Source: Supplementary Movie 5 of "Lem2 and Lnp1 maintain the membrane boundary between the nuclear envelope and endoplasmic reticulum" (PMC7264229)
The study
The authors delete the genes for two conserved membrane proteins, Lem2 (inner nuclear membrane) and Lnp1 (ER), in Schizosaccharomyces pombe, examine membranes and nuclear proteins in living cells, and test how other membrane proteins, including the ER protein Apq12, relate to them.

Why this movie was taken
It follows lem2Δlnp1Δ double-deletion cells that overexpress Apq12; companion movies show wild-type cells and other mutants. Green is GFP-GST-NLS, a soluble protein carrying a nuclear localization signal. Magenta is two markers in one colour: Ish1-mCherry (nuclear envelope) and Atb2-mCherry (microtubules, used to show the mitotic spindle). Single panel of growing cells. Each frame is a maximum-intensity projection of optical sections 1 µm apart, denoised and deconvolved. Frames are 5 min apart; the printed clock runs from 00:00:00 to 05:20:00 (h:min:s). Scale bar 10 µm.

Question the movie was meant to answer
How is the green protein distributed between nucleus and cytoplasm in these cells over time, in interphase and in mitosis?

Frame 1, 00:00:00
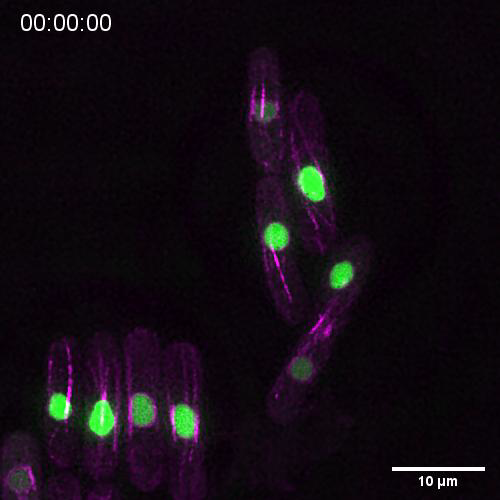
These fission yeast cells keep a soluble cargo, GFP-GST-NLS, inside the nucleus by continually importing it through nuclear pores. From other work, importins bind the NLS, and the GST-enlarged cargo diffuses back out only slowly, so a rise in cytoplasmic signal would suggest leakage through the envelope or weakened import. Fission yeast divides with a closed mitosis: the spindle forms inside the nucleus, and the envelope must stretch, divide and reseal around it. Lem2 is known to help seal the envelope, and Lnp1 shapes ER, which is continuous with it. With both genes deleted, the movie tests whether extra Apq12 lets the cells hold their cargo.

At the start, the barrier appears to be working in most cells, because GFP fills compact nuclei while the cytoplasm stays dark. Long Atb2 bundles along the cell axes indicate interphase, and I see no clear intranuclear spindle. In the bent pair, microtubules cluster between two separated nuclei, probably the post-anaphase array of a recent division; one nucleus is much dimmer than its partner, but its cytoplasm is as dark as its neighbours', so that cell simply holds little cargo. The uppermost cell and the one in the lower-left corner are also dim, yet both carry a faint cytoplasmic haze. Their cargo is probably displaced rather than missing, by leakage or by slower import.

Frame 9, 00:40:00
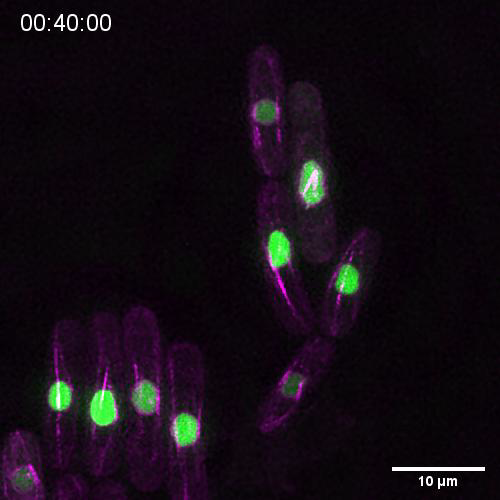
The long upper-right cell has entered mitosis: its cytoplasmic microtubule bundles are gone, and by 00:35 Atb2 is gathered into a short bright bar inside the nucleus, first lying across the cell, then turned closer to its long axis by 00:40. The spindle is still short and the nucleus undivided, so anaphase elongation has not begun. GFP still fills this nucleus, but less brightly and evenly by 00:40, and a faint haze has risen in the cytoplasm. This suggests modest cargo escape or weaker import even before the nucleus stretches; most cargo remains nuclear.

Interphase nuclei also lose cargo, and regain it. The uppermost cell roughly doubles its nuclear GFP between 00:00 and 00:15, then loses more than half of it between 00:25 and 00:30 as its cytoplasm brightens, without forming a spindle; it has only begun to recover by 00:40. The cell below it dims for a single frame at 00:05, with haze, and is full again at 00:10. Losses this abrupt and reversible probably reflect envelope ruptures that reseal, though a brief import failure would look alike.

The bent pair has become two distinct daughters with their own interphase microtubules, supporting the post-anaphase reading. The dim sister's GFP stays flat in a dark cytoplasm, so it has less cargo overall, perhaps after unequal partitioning. The four lower neighbours keep GFP nuclear throughout.

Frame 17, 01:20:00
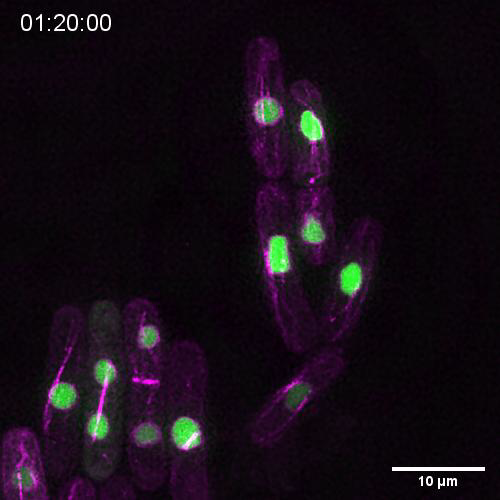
Anaphase now coincides with a clear loss of cargo from the nucleus. As the upper-right cell's spindle elongated by 00:45, its nuclear GFP dropped to about half and its cytoplasm brightened. At 00:50 its two separated daughter nuclei held similar amounts, but by 00:55 one had brightened sharply while its sister had lost about half of its GFP into a hazy cytoplasm. The sister then refilled slowly to 01:20. One nucleus therefore probably breached, or opened again, late in anaphase, while the other was sealed enough to import the shared pool; unequal import capacity could also contribute. This route could explain the bent pair's dim daughter.

Among the lower neighbours, the second cell is in anaphase with GFP in its cytoplasm. The third also leaked, modestly: its nuclear signal more than halved between 01:05 and 01:15 as faint haze appeared, both daughters equally dim, and by 01:20 one is refilling ahead of the other. The fourth has a short spindle and still holds its cargo.

Interphase losses recur too. The leftmost lower cell lost more than half of its nuclear GFP to its cytoplasm by 01:05 without forming a spindle and had mostly recovered by 01:20; the uppermost cell, refilled by 00:50, dipped again at 01:00 and was restored by 01:15. Transient ruptures that reseal are the likeliest cause, though brief import failure is possible.

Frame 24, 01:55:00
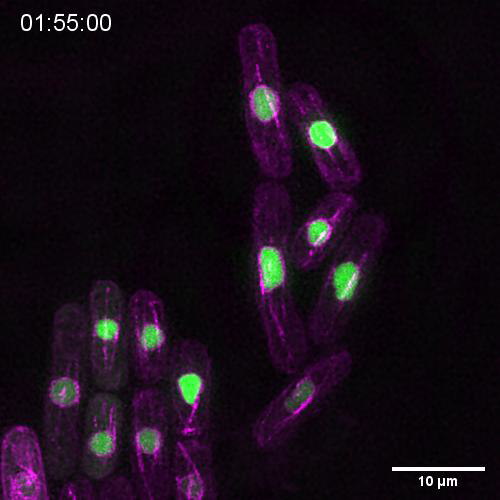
Mitotic loss of nuclear cargo recurs here, but daughter nuclei share the pool differently. In the second lower cell, GFP drains further as the spindle reaches full length at 01:25, then both daughters refill over half an hour, in turn rather than together: one leads until 01:40, and the other overtakes it by 01:50. Their cytoplasm is still hazy at 01:55, after the septum has formed, so recovery is slow or incomplete.

The fourth cell holds its cargo until its spindle elongates. At 01:30 its two nuclei are similarly dimmed, yet by 01:40 one is intensely bright while its sister, lying at the edge of the field, has fallen to about a third of that level and keeps dropping. This divergence after chromosome separation supports the earlier idea that one nucleus imports the common pool before septation while the other leaks, rather than unequal division of cargo at the outset.

The leftmost lower cell loses half of its nuclear GFP at 01:40 without a spindle, recovers by 01:45, then dims with a cytoplasmic haze by 01:55, when a compact Atb2 spot in its nucleus may mark mitotic entry. The corner cell, also without a visible spindle, has stayed dim and hazy since about 01:35. Ruptures that reseal sooner or later would explain both, although fluctuating import remains possible. Upper-group nuclei retain cargo, including the uppermost, now steady after its earlier dips.

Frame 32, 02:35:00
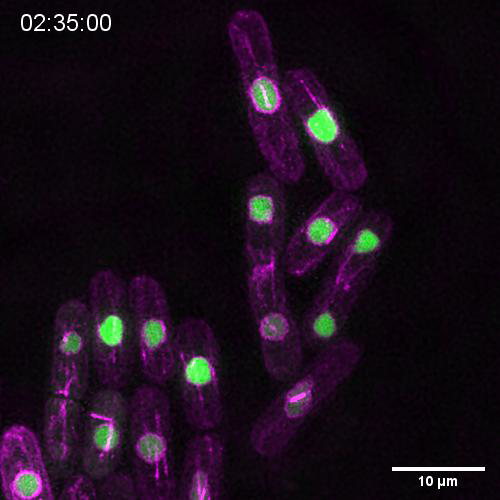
Three more nuclei divide here, and each releases cargo to a different extent. In the right-hand cell of the upper group, GFP stays nuclear as the spindle starts to elongate at 02:15. Its daughters dim only slightly at full spindle length (02:20); one recovers by 02:25, the other by 02:30, with little cytoplasmic haze, so any leak was brief. In its long neighbour the daughters are still full at 02:20, but by 02:25 both have lost about half of their GFP and a faint haze has risen. By 02:30, while the spindle still links them, one has refilled and its sister has not. Both nuclei therefore leaked, and one probably resealed or imported first.

The leftmost lower cell forms a spindle by 02:00, so its dimming at 01:55 probably belongs to mitotic entry rather than interphase rupture. It divides with diffuse cytoplasmic GFP; one daughter holds some cargo at 02:15, loses half of it by 02:20 and partly refills, while its sister stays empty.

The second lower cell's daughters leak in interphase. The brighter one loses nearly half of its nuclear GFP at 02:05, its cytoplasm brightening in step, and is full again at 02:10 with clearing cytoplasm: a single brief loss. The other dims and turns hazy around 02:05–02:25 with no evident mitotic spindle, then partly recovers. Rupture and resealing, or faltering import, would explain these, so extra Apq12 has not stabilised every nucleus.

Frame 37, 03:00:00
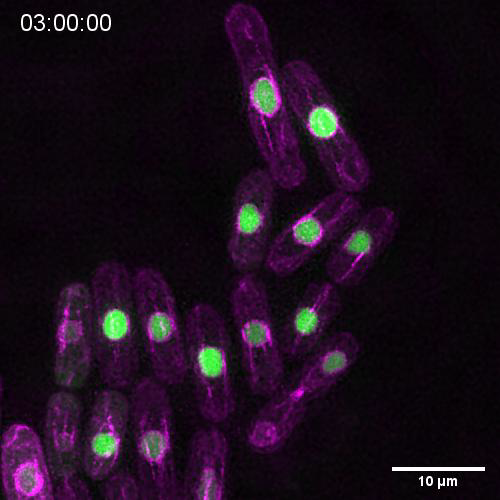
The cell below the upper group shows cargo changing sides after its nucleus has divided. Its short spindle elongates by 02:40, with GFP evenly shared. At full spindle length (02:45) the lower daughter still holds its share while the upper has lost about half. By 02:50 this is reversed: the upper has refilled and the lower is nearly empty, and the contrast strengthens by 03:00. Their combined nuclear GFP barely changes, so cargo probably left one nucleus and was imported by the other. The upper daughter probably leaked first and then sealed, and the lower breached later; import differences alone would not readily empty a nucleus this fast.

The long cell's daughters part with their inequality fixed: one was refilled by 02:40, while its sister gains only slowly in a fairly clear cytoplasm. It may therefore be short of cargo rather than still leaking. The full daughter shows a faint cytoplasmic haze at 03:00 with its nucleus still bright, perhaps a small leak. Their right-hand neighbours stay broadly similar through septation.

The leftmost lower daughter that had partly refilled loses its nuclear GFP again by 02:55–03:00, with a hazier cytoplasm and no spindle. This suggests that resealing after mitosis failed or was only temporary, though faltering import would look similar. Bars over both uppermost nuclei vanish without division, so they were probably overlying interphase microtubules.

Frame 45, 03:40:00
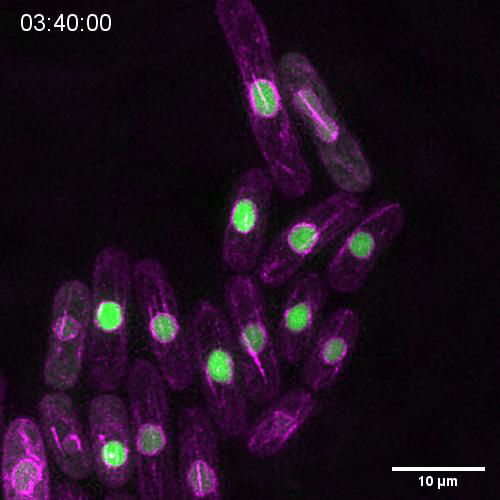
Mitotic leakage can start before the nucleus stretches. In the right-hand cell of the uppermost pair, a faint cytoplasmic haze appears at 03:05 while the nucleus is still bright, and largely persists. By 03:25 the nucleus has lost about a third of its GFP and the cytoplasm is clearly brighter. A short spindle lies across the nucleus at 03:30 and turns along the cell by 03:35; as it elongates at 03:40, more than half of the remaining cargo goes. Stretching therefore adds to the loss but cannot have started it. In fission yeast the envelope opens locally beneath the spindle pole body at mitotic onset and again at mid-nucleus late in anaphase [PMC11148042]; the first opening, left leaky, could explain the loss around 03:25, though reduced import is possible and the earlier haze precedes any spindle.

The leftmost lower daughter stays dim and hazy for the whole interval without a spindle, so its defect now looks sustained rather than a brief rupture; its sister below is emptier still. By contrast, the depleted daughter of the recent lower-right division remains almost empty in a dark cytoplasm, with its Ish1 outline becoming angular. It probably inherited too little cargo to refill, so its GFP cannot reveal whether it has sealed.

Most other nuclei retain cargo; bars crossing several of them extend into the cytoplasm and disappear without division, consistent with overlying interphase microtubules.

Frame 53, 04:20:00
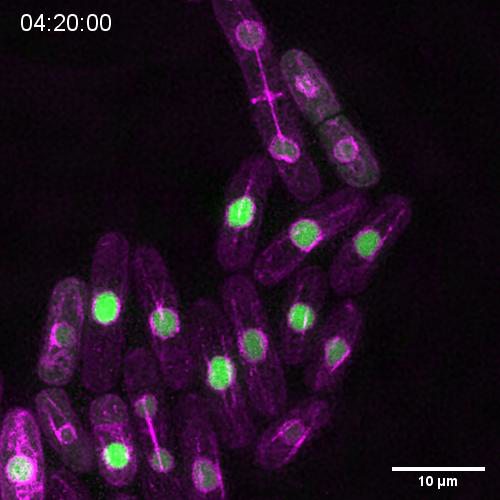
Late-anaphase recovery can fail here. In the right-hand cell of the uppermost pair, both daughter nuclei briefly regain GFP at 03:45 as the spindle reaches full length, yet by 03:50, as the spindle breaks down, both are dim again. Their cytoplasm stays hazy through septation to 04:20, so import probably began to refill them before a breach persisted or reopened; weakened import would look similar.

Its long neighbour behaves differently: GFP stays concentrated alongside a short spindle at 04:00–04:05 and is still held, evenly, as the nucleus becomes a dumbbell at 04:10. At 04:15, with the spindle long, one daughter has lost most of its GFP, and by 04:20 the other has dimmed too, with a faint haze. Here loss fits late elongation rather than mitotic entry, and the two nuclei fail at different moments. The Atb2 crossbar at mid-cell by 04:20 is probably the post-anaphase array assembling at the division site. A lower cell also goes from short spindle to two dim daughters between 04:15 and 04:20.

The cell in the lower-left corner concentrates GFP in its nucleus again from about 04:05, after more than an hour of haze, whereas the leftmost lower daughter stays dim in a cytoplasm of unchanged haze. Most interphase nuclei still hold cargo.

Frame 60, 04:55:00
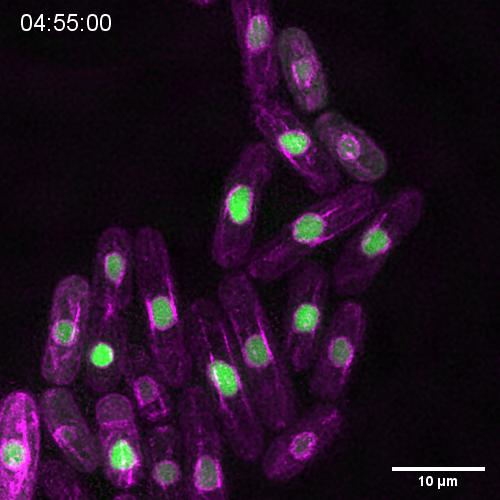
Sister nuclei again become unequal only after they separate. In the tall lower-group cell, GFP stays nuclear around a short spindle at 04:30, and at 04:35 both daughters are still full. By 04:40, with the spindle fully extended, one is intensely bright and its sister has lost well over half of its cargo, with little haze; the sister then refills slowly to 04:55. One nucleus probably leaked late in anaphase while the other stayed closed and took up part of what escaped; a purely unequal import would not drain it so fast.

The long uppermost cell also recovers unevenly: as the spindle disassembles at 04:25, one daughter refills by 04:30–04:40 while the other lags. In the smaller dividing cell below, one daughter empties further from 04:20 to 04:30 as its sister brightens; the sister then fades between 04:50 and 04:55, perhaps leaking again.

Transient losses also occur without a spindle. The corner cell loses almost half of its nuclear GFP by 04:25 and regains it by 04:40. The leftmost hazy daughter now gradually concentrates GFP from about 04:35, so its defect is at least partly reversible. The uppermost right-hand daughters remain hazy over an hour after anaphase; the lower of them brightens by 04:45 and drops again by 04:50, so repair, if failed sealing is the cause, is slow or does not last. Most interphase nuclei still hold cargo.

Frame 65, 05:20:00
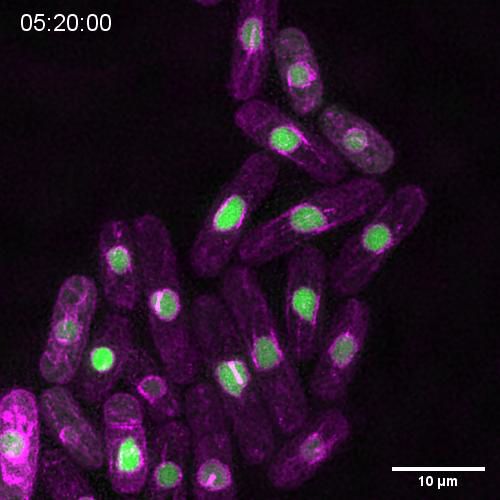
Interphase nuclei in this strain can still lose their cargo abruptly. The leftmost lower daughter, which has been slowly concentrating GFP, peaks at 05:10 with a bright nucleus and its clearest cytoplasm. By 05:15 it is dim and hazy again, and it remains so at 05:20 without a spindle. Loss within five minutes after successful import favours a repeated rupture over a constant import defect, although abrupt import failure is not excluded.

Three cells are now entering mitosis. In two long lower-group cells and one below them, cytoplasmic bundles give way to short, thick Atb2 bars inside undivided nuclei by 05:20. The two long cells keep GFP mostly nuclear with little cytoplasmic haze, so assembling a spindle does not by itself empty the nucleus; the lowest is dimmer.

Both uppermost right-hand daughters have now regained appreciable and nearly equal nuclear GFP, though their cytoplasm is still hazy more than an hour and a half after anaphase, so slow recovery is possible. Most other interphase nuclei retain cargo: with extra Apq12, retention is common but not secure.

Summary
These cells concentrate GFP-GST-NLS by import through nuclear pores and keep it only while the nuclear envelope holds. At 00:00 most nuclei were bright and the cytoplasm was dark. In closed mitosis most dividing nuclei lost cargo around spindle elongation: the first by 00:45, others at 01:15, 01:25–01:30, 02:25, 02:45 and 04:15–04:20. A few released little (02:20), and one lost about a third by 03:25, just before its spindle was visible.

Refilling took from about five minutes to more than an hour (uppermost right-hand daughters, still hazy at 05:20). Interphase nuclei also lost cargo without a spindle, in several unrelated cells: the uppermost (00:30, 01:00), the leftmost lower cell (01:05, 01:40) and one of its daughters (02:55, 05:15), a neighbour's daughter (02:05) and the corner cell (long hazy spells, 04:25). Nuclear and cytoplasmic signals changed in opposite directions while neighbours stayed steady, so cargo moved. Leakage followed by resealing and reimport is the likeliest explanation, though faltering import could contribute.

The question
In interphase GFP is mainly nuclear in most cells, with a minority showing transient (02:05) or prolonged (03:00–04:00) cytoplasmic haze. Nuclei with short spindles often stay bright (01:20, 04:30, 05:20), but nuclear signal commonly falls during anaphase, usually with some haze, then recovers to varying extents.

The companions give this meaning. Wild-type nuclei stay filled through interphase and anaphase, with daughters evenly loaded. Falls of more than a quarter that recovered within 30 min numbered none in 49 nucleus-hours of wild type, 35 in 94 of the double deletion, and 22 in 84 here (some of them mitotic). So extra Apq12 does not restore wild-type retention; one field per strain cannot show whether the smaller rate is a real improvement. Envelope rupture and import rate have no direct marker, and the brightest nuclei saturate the display, hiding small losses.

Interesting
First, sisters become unequal after they separate. In several divisions both held similar cargo, then diverged within 5–10 min (00:50–00:55, 01:30–01:40, 04:35–04:40), and in one the fuller nucleus emptied as its sister filled, their total barely changing (02:45–02:50). One nucleus probably leaks late in anaphase, when the envelope normally opens at mid-nucleus [PMC11148042], while the other seals and imports the pool. I am confident of the divergence, moderately of the explanation. Photoconverting one daughter's cargo at anaphase, with an ESCRT-III marker, would test it.

Second, interphase leakiness comes in bouts: the uppermost cell dipped repeatedly until 01:10, then held cargo for three hours, whereas the leftmost lower cell leaked from 01:00 and both of its daughters stayed hazy for hours, one never refilling. Local envelope damage, passing Apq12 shortage or inheritance could explain this. Confidence in the bouts is good, in inheritance low, from one lineage. Tracking many lineages with tagged Apq12 would help.

Third, a lower-left cell may have made an anucleate compartment. A transverse Atb2 bar appears beside its nucleus at 02:30–02:40 without a spindle; later a lasting band (04:20–05:20) separates a hazy end with no visible nucleus from a nucleated side whose cytoplasm has cleared. Without a nucleus, the trapped cargo would have nowhere to go. A misplaced septum is likely, overlapping cells possible. Confidence is moderate; calcofluor and DNA staining with full z-stacks would settle it.

